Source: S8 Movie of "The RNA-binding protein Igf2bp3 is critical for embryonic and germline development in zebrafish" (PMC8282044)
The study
The authors make and analyse zebrafish igf2bp3 mutants to ask what this RNA-binding protein does in the early embryo and in the germline, including the primordial germ cells (PGCs), the precursors of eggs and sperm.

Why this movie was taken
To follow individual PGCs live in a maternal-zygotic (MZ) igf2bp3 la659Tg embryo, which carries a retroviral insertion in intron 1 and lacks both the mother's and its own gene function. PGCs are labelled by a GFP-nos1 3'UTR reporter (shown in grey, bright cells). Single panel, spinning disk confocal, around tailbud (bud) stage, about 10 h after fertilisation. The methods for PGC time-lapses give a 20X objective, 1 µm z-steps shown as maximum projections, and one frame per minute for 60 min; the 60 frames here fit this. The red dashed line at right, labelled Midline, marks the embryonic midline; a red arrow points out one place of interest. No clock or scale bar is visible.

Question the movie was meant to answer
How do individual labelled PGCs in the mutant behave over time, in position, shape and number?

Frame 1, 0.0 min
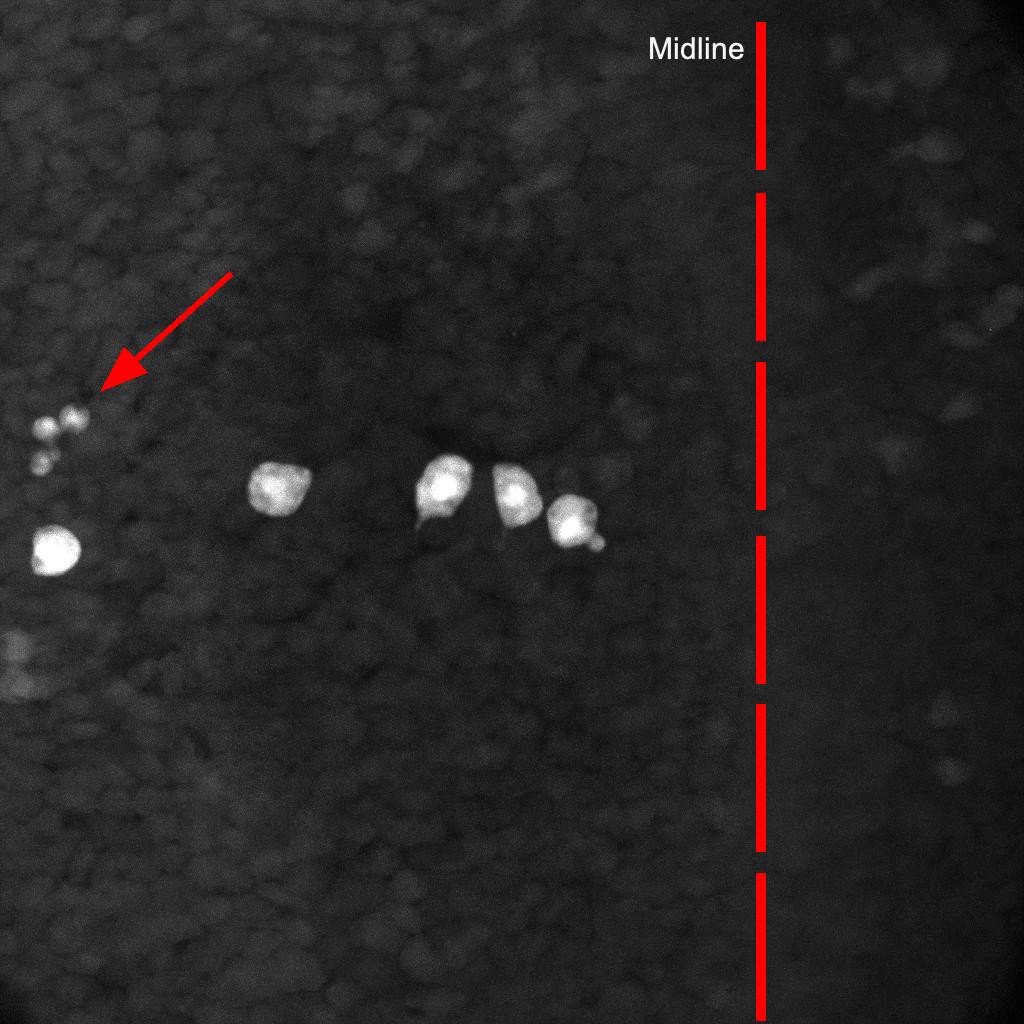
Primordial germ cells (PGCs) are set apart early in zebrafish by inherited maternal germ plasm, then crawl through somatic tissue toward the future gonad. Other work shows that they move by pressure-driven blebs and follow Cxcl12a through the receptor Cxcr4b, with bouts of migration broken by rounded tumbling phases. The nos1 3'UTR restricts the GFP reporter: miR-430 helps silence such messages in the soma, while Dead end protects them in PGCs, so the somatic cells stay faint. Igf2bp3 binds mRNAs, and in other contexts stabilises them; without the maternal supply, messages needed for PGC survival or movement may fail. The movie tests whether mutant PGCs keep their position, shape and number.

At the start, five intact PGCs lie spread from lateral tissue toward the midline, and no comparably bright PGC appears across it. Several look motility-competent: two have a thin process on the same side, possibly a retracting tail, and the most medial carries a small round bud, either a bleb or a piece being shed. At the arrow, reporter fills a cluster of small spheres, each much smaller than a PGC. These are probably remains of a fragmented PGC, but one frame cannot show their origin or establish apoptosis.

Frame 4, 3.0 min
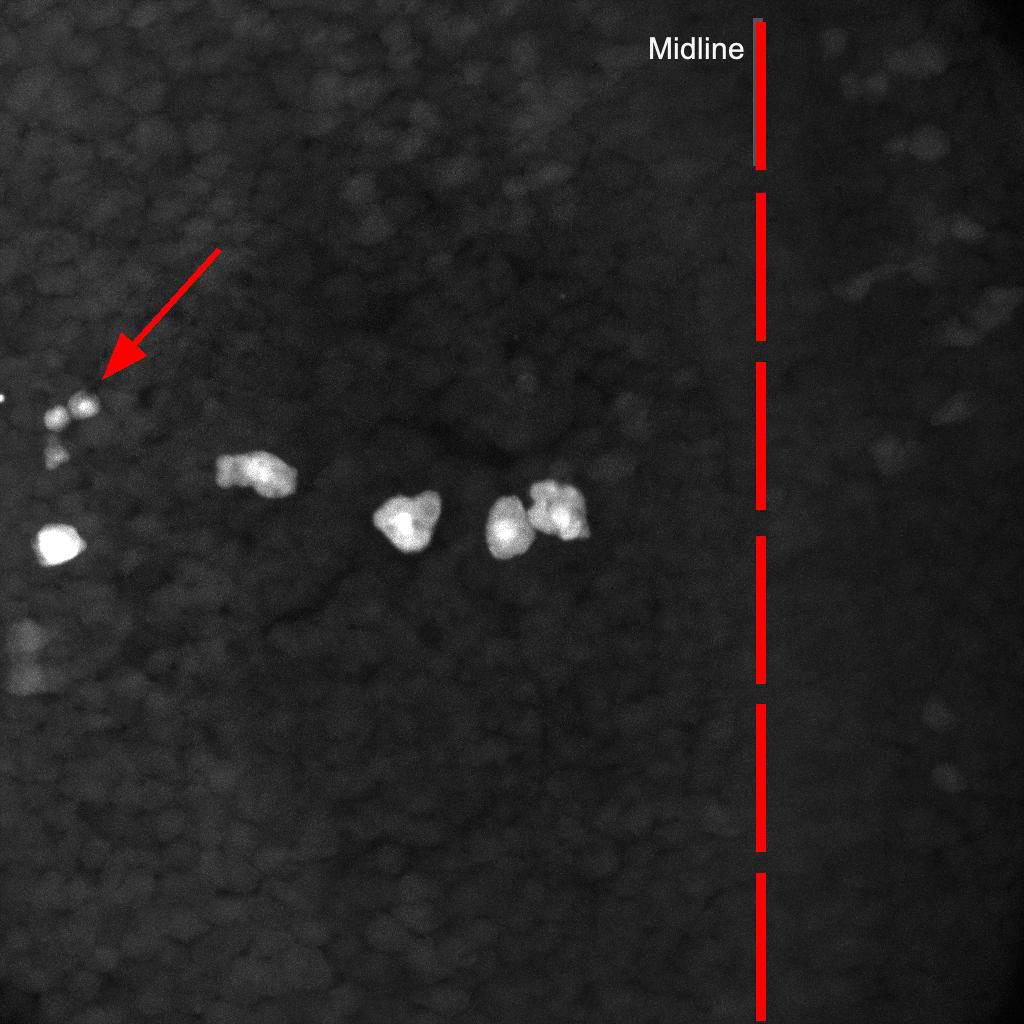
The mutant PGCs can still build protrusions and crawl: the third PGC from the lateral side inflates a rounded, bleb-like lobe through a narrow neck within one minute, then pours its body into it. Its bright centre, probably the nucleus, has crossed by 2 min, and the old rear is drawn in by 3 min, carrying the cell most of its own diameter. Pressure-driven cytoplasmic flow with rear contraction would explain this.

That lobe grew where the thin process had been, and the fourth PGC also advanced on its process side, so my "retracting tail" reading was probably wrong. The second PGC stretches laterally, away from the midline. The most medial PGC becomes many-lobed and meets the fourth, its bud giving no sign of detaching.

The most lateral PGC stays compact, and the arrowed spheres stay separate, shifting only slightly, along with nearby somatic cells. They are probably carried passively, fitting inert fragments. All five intact PGCs persist.

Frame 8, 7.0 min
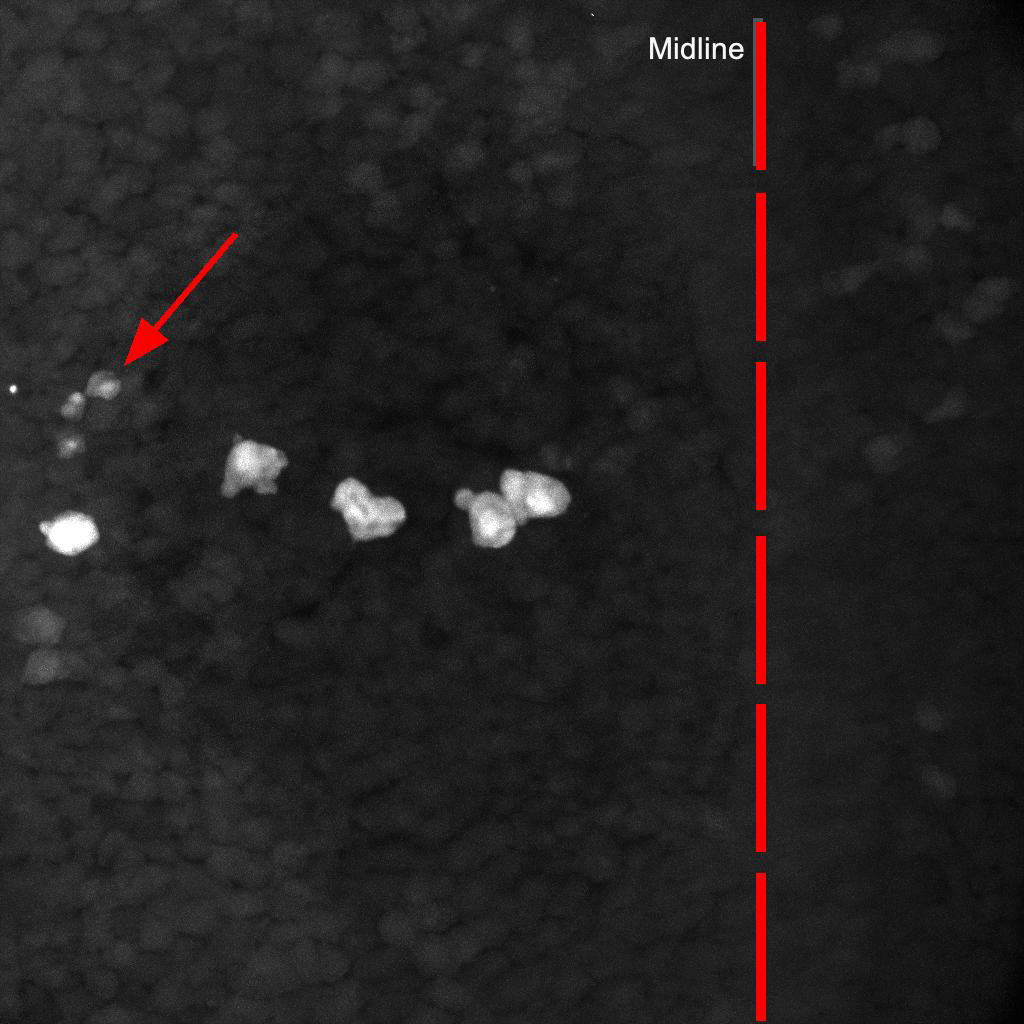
The medial PGCs keep polarising away from the midline while the lateral tissue converges toward it, so the row of PGCs narrows. The third PGC from the lateral side becomes almost round at 4 min, then puts out lobes on its lateral side from 5 min and moves roughly half its length that way. This resembles a brief tumble followed by a run. The two most medial PGCs stay in contact and also shift laterally; one has a round bleb on its lateral side by 7 min, and the other has smoothed its many lobes, which argues against shedding. A guidance cue such as Cxcl12a could bias this, but the cue is not seen here.

The second PGC stalls and grows ragged, with short points on its trailing, medial side. These are probably retraction fibres, though early damage is possible. The most lateral PGC drifts with neighbouring somatic cells, showing only a tiny bud. The arrowed spheres drift too, and become dimmer and mottled, consistent with decaying remains or a change in depth. All five PGCs persist.

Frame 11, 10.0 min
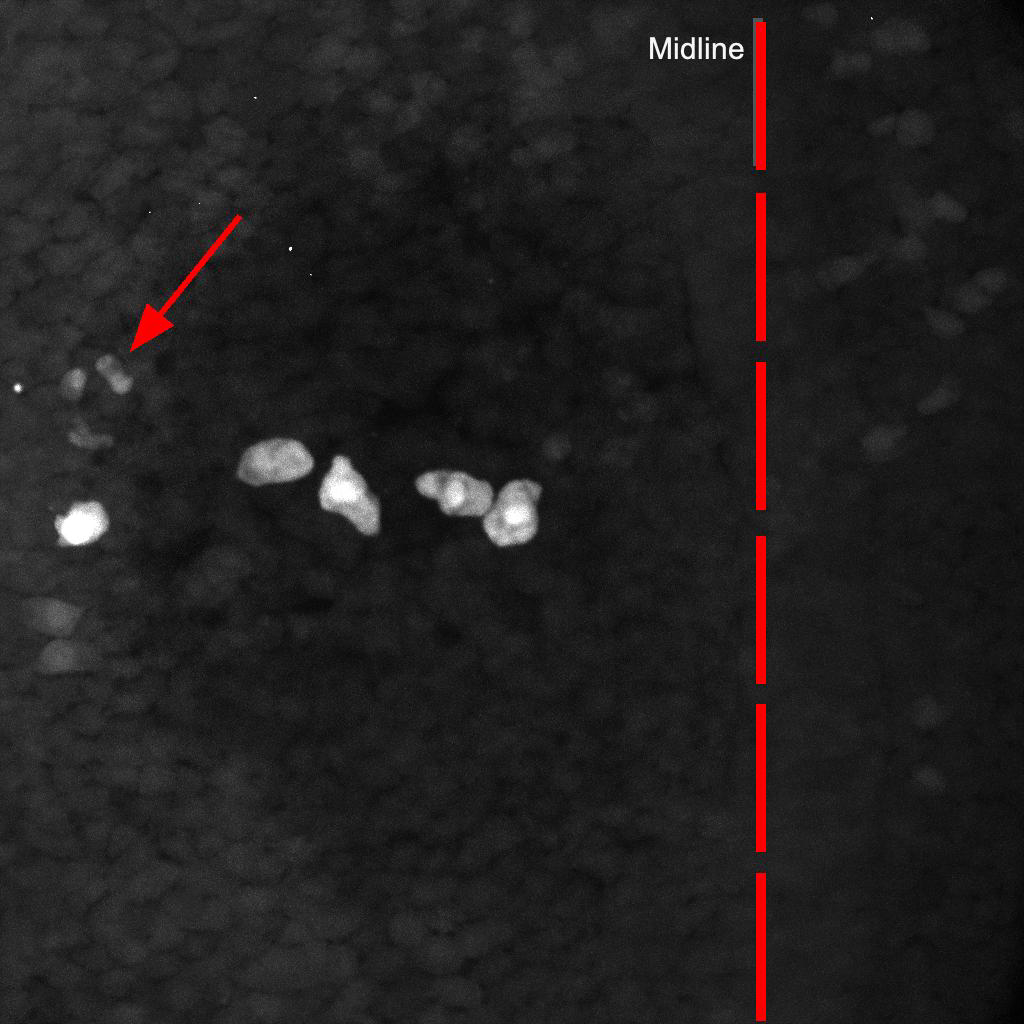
The second PGC recovers a smooth outline, which makes the early damage I raised unlikely. Its points shorten and are gone by 10 min, leaving an oval, evenly labelled body shifted toward the midline, further than neighbouring tissue drift alone would carry it. Its cortex may have reorganised between runs.

The third PGC polarises again. A thin point forms at its trailing end at 8 min, stretches into a knobbed tail by 9 min, and largely merges into a tapered rear by 10 min while a narrow lobe pushes out in front. This is probably rear contraction pulling an adhesion free, and it nearly closes the gap to the second PGC. The fourth PGC's bleb widens into a leading lobe and the cell elongates laterally; the fifth follows, still touching it.

The most lateral PGC remains compact and drifts with the tissue. The arrowed remains deform, one into a dumbbell and another into a faint crescent, consistent with continued breakdown or squeezing by neighbours, though engulfment cannot be seen. All five PGCs persist.

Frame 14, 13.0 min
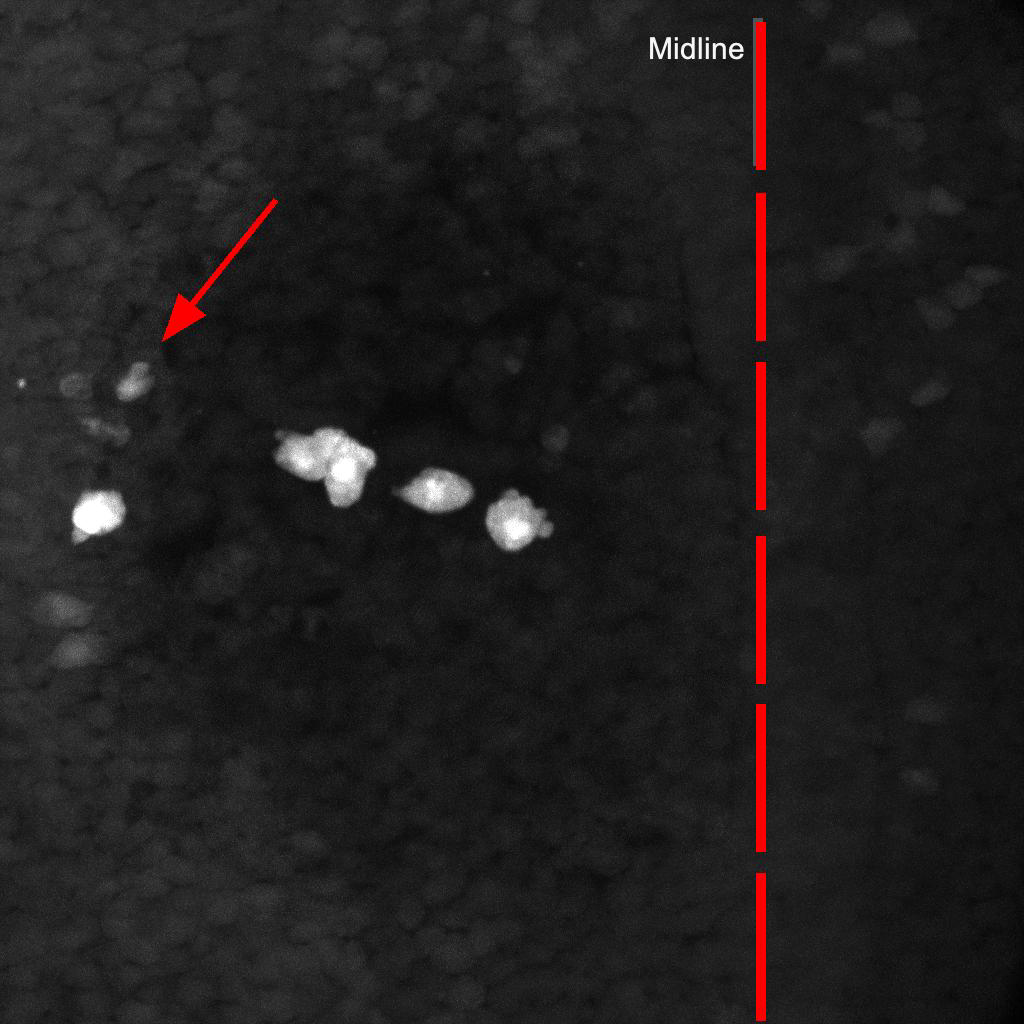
The PGCs rearrange their contacts: the two most medial cells part, while the second and third meet. The fourth PGC slides laterally and smooths into a lemon shape with a small point at its lateral end. The fifth barely moves, breaking their contact, so it is no longer following. It becomes star-shaped at 12 min, then rounds up with several small buds by 13 min. Blebbing on several sides without net travel fits a tumble, in which no single front is sustained; early apoptotic blebbing could look similar.

The second PGC moves medially faster than nearby tissue and abuts the third, which puts out new lobes while its bright centre hardly advances. This could be adhesion or a chance collision, and some overlap may come from the projection.

The most lateral PGC and arrowed remains drift medially together. The PGC gains a short trailing point; one fragment compacts while its neighbours fade, consistent with continued decay. Five PGCs remain, without new fragmentation.

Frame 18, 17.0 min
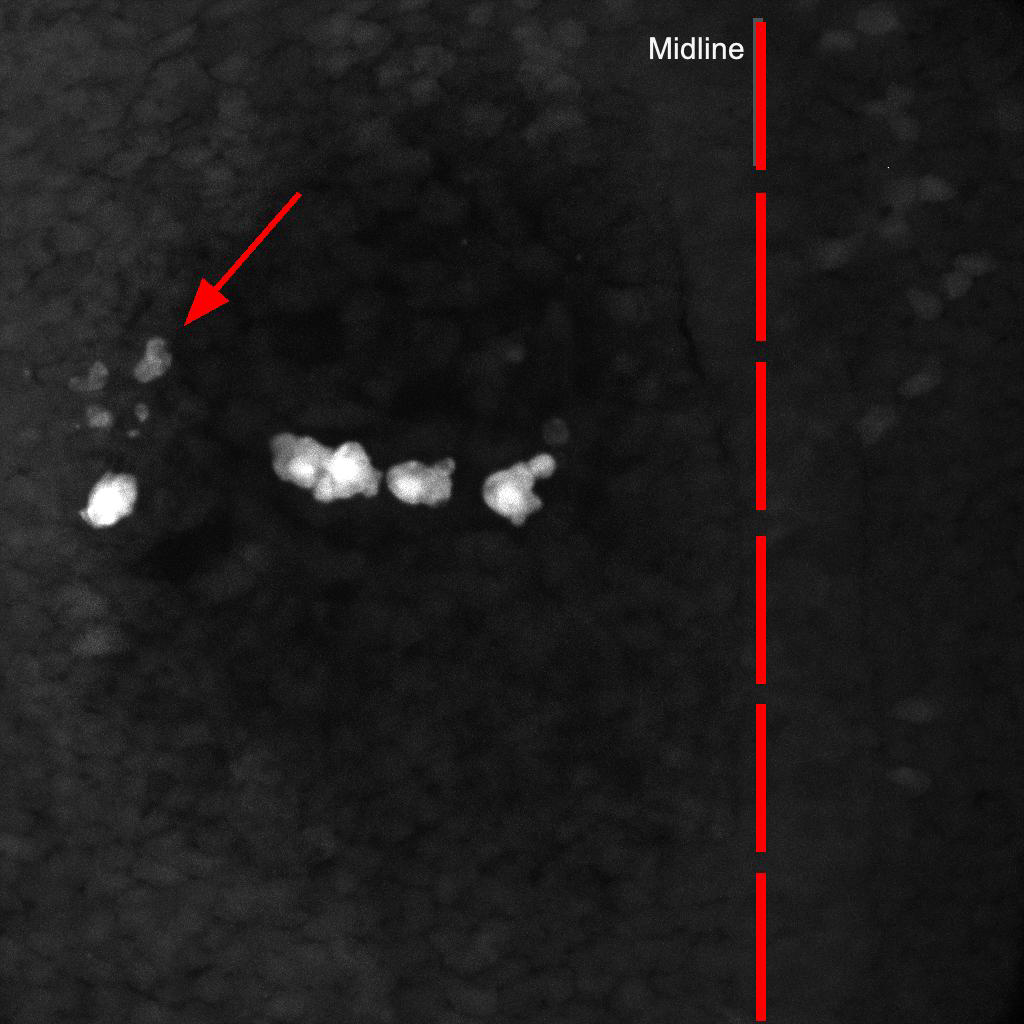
The mutant PGCs keep blebbing without breaking apart. The fifth PGC absorbs its buds, becomes a compact polygon by 16 min, then pushes out a rounded, necked knob toward the midline at 17 min. That recovery makes the apoptotic blebbing I raised unlikely and favours a tumble. The knob could be a new front or a retracting tail; its body has not followed it.

The fourth PGC resumes its lateral run. Its front point gives way to a broad lobe at 14 min, its bright centre advances, and a medial knob at 15 min is mostly drawn in by 16 min, fitting rear contraction. It nearly reaches the touching second and third PGCs, which protrude on several sides but gain little ground. A cleft between their bodies confirms two cells in contact, not one dividing or fused.

The arrowed remains split further: the faint crescent resolves into separate small bodies by 17 min, supporting ongoing breakdown, as they and the most lateral PGC drift medially. All five PGCs persist.

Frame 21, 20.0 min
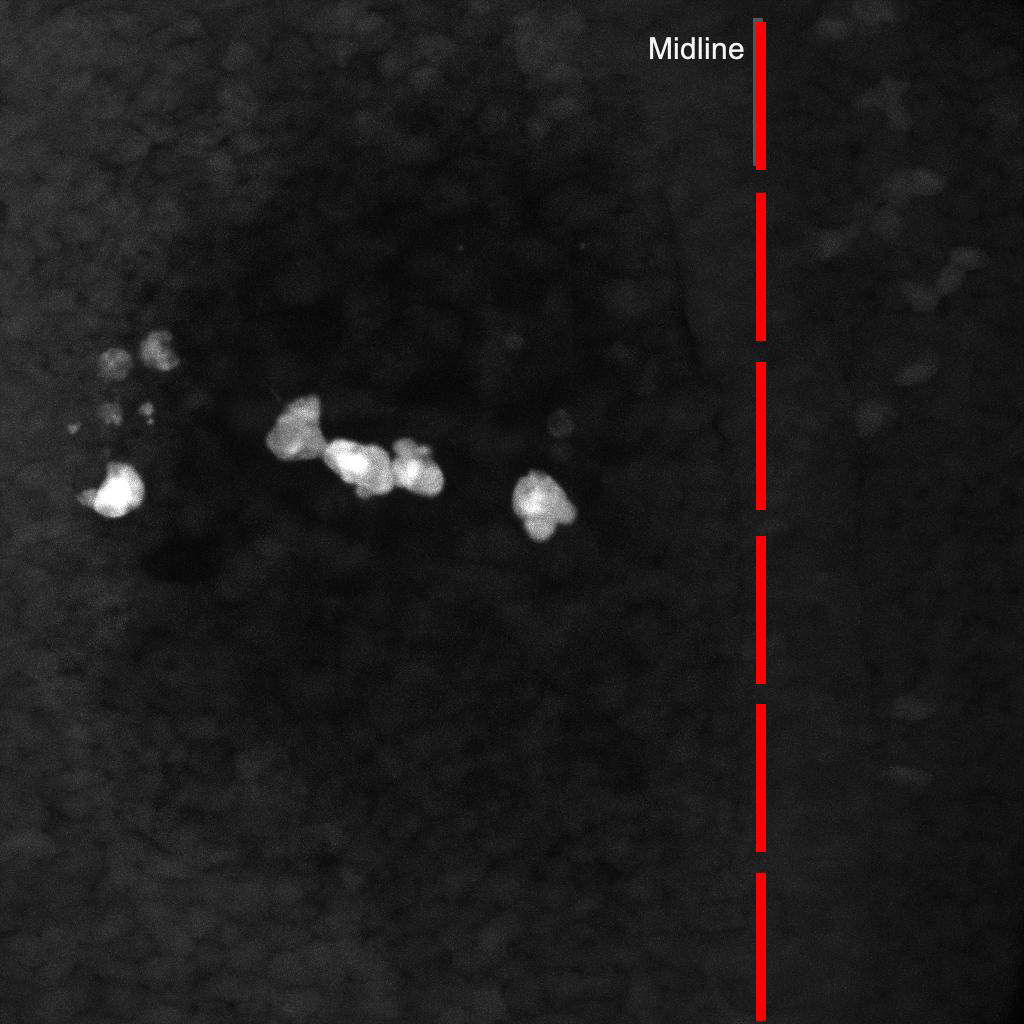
The mutant PGCs switch direction and exchange contacts. The second PGC pulls laterally off the third until only a narrow contact remains, sprouts a thin process on its flank at 19 min, then fills that site with a broad lobe parallel to the midline by 20 min, probably repolarising. Its reporter dims and its bright centre is lost. Spreading or a change of depth could explain this, but early decline is possible, so this cell deserves watching.

The fourth PGC smooths and touches the third by 19 min, making a chain of three, then buds on one side. The fifth absorbs its knob while its body moves medially by about half a cell diameter, outpacing a faint neighbouring cell. It now travels away from the others, which weakens the idea of a shared lateral cue.

The most lateral PGC still drifts medially, with a trailing point. Nearby, the remains that were arrowed turn more mottled and lobed, consistent with continuing breakdown. All five PGCs persist.

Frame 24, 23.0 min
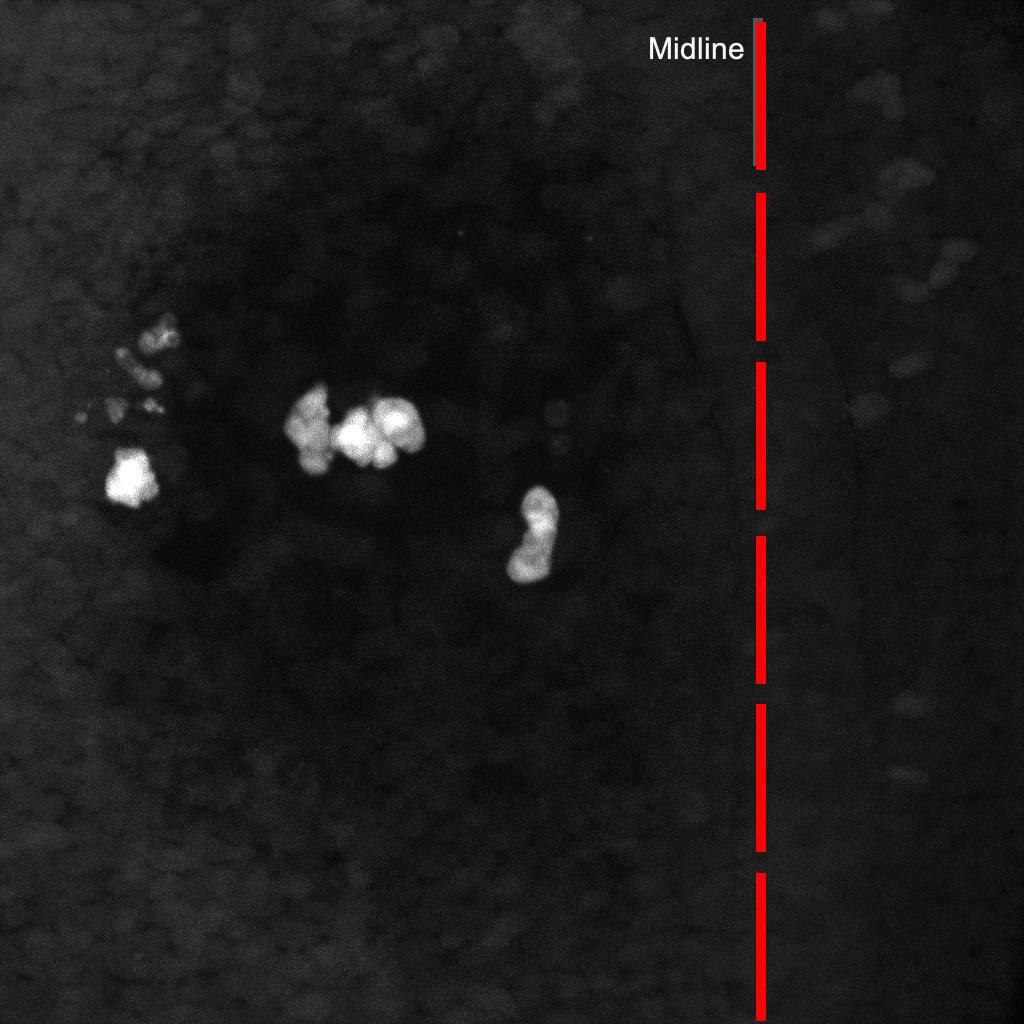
The mutant PGCs still turn and move by bleb-driven flow. The fourth PGC's side bud swells by 21 min into a lobe behind a narrow neck; its bright centre, probably the nucleus, has entered the lobe by 22 min, and the old body, now a tapering tail, is drawn in by 23 min, leaving the cell rounded beside the third PGC. The fifth turns from its medial path to run parallel to the midline, opposite to the fourth's shift. It narrows, pushes out a large lobe, and by 23 min is a two-lobed column with its bright centre at the constriction, probably squeezing through.

The second PGC is the concern: it stays dim and becomes mottled and lumpy, with a rounded end lobe. That strengthens the suspicion of decline, though active blebbing remains possible.

The most lateral PGC's trailing point fills into a blunt bud by 21 min. At 22 min the bud is gone and a separate speck sits in its place, fading by 23 min, so the cell may have pinched off a small piece while the rest of the bud was drawn back. One spherical remnant becomes a knobby rod, fitting continued breakdown. All five PGCs persist.

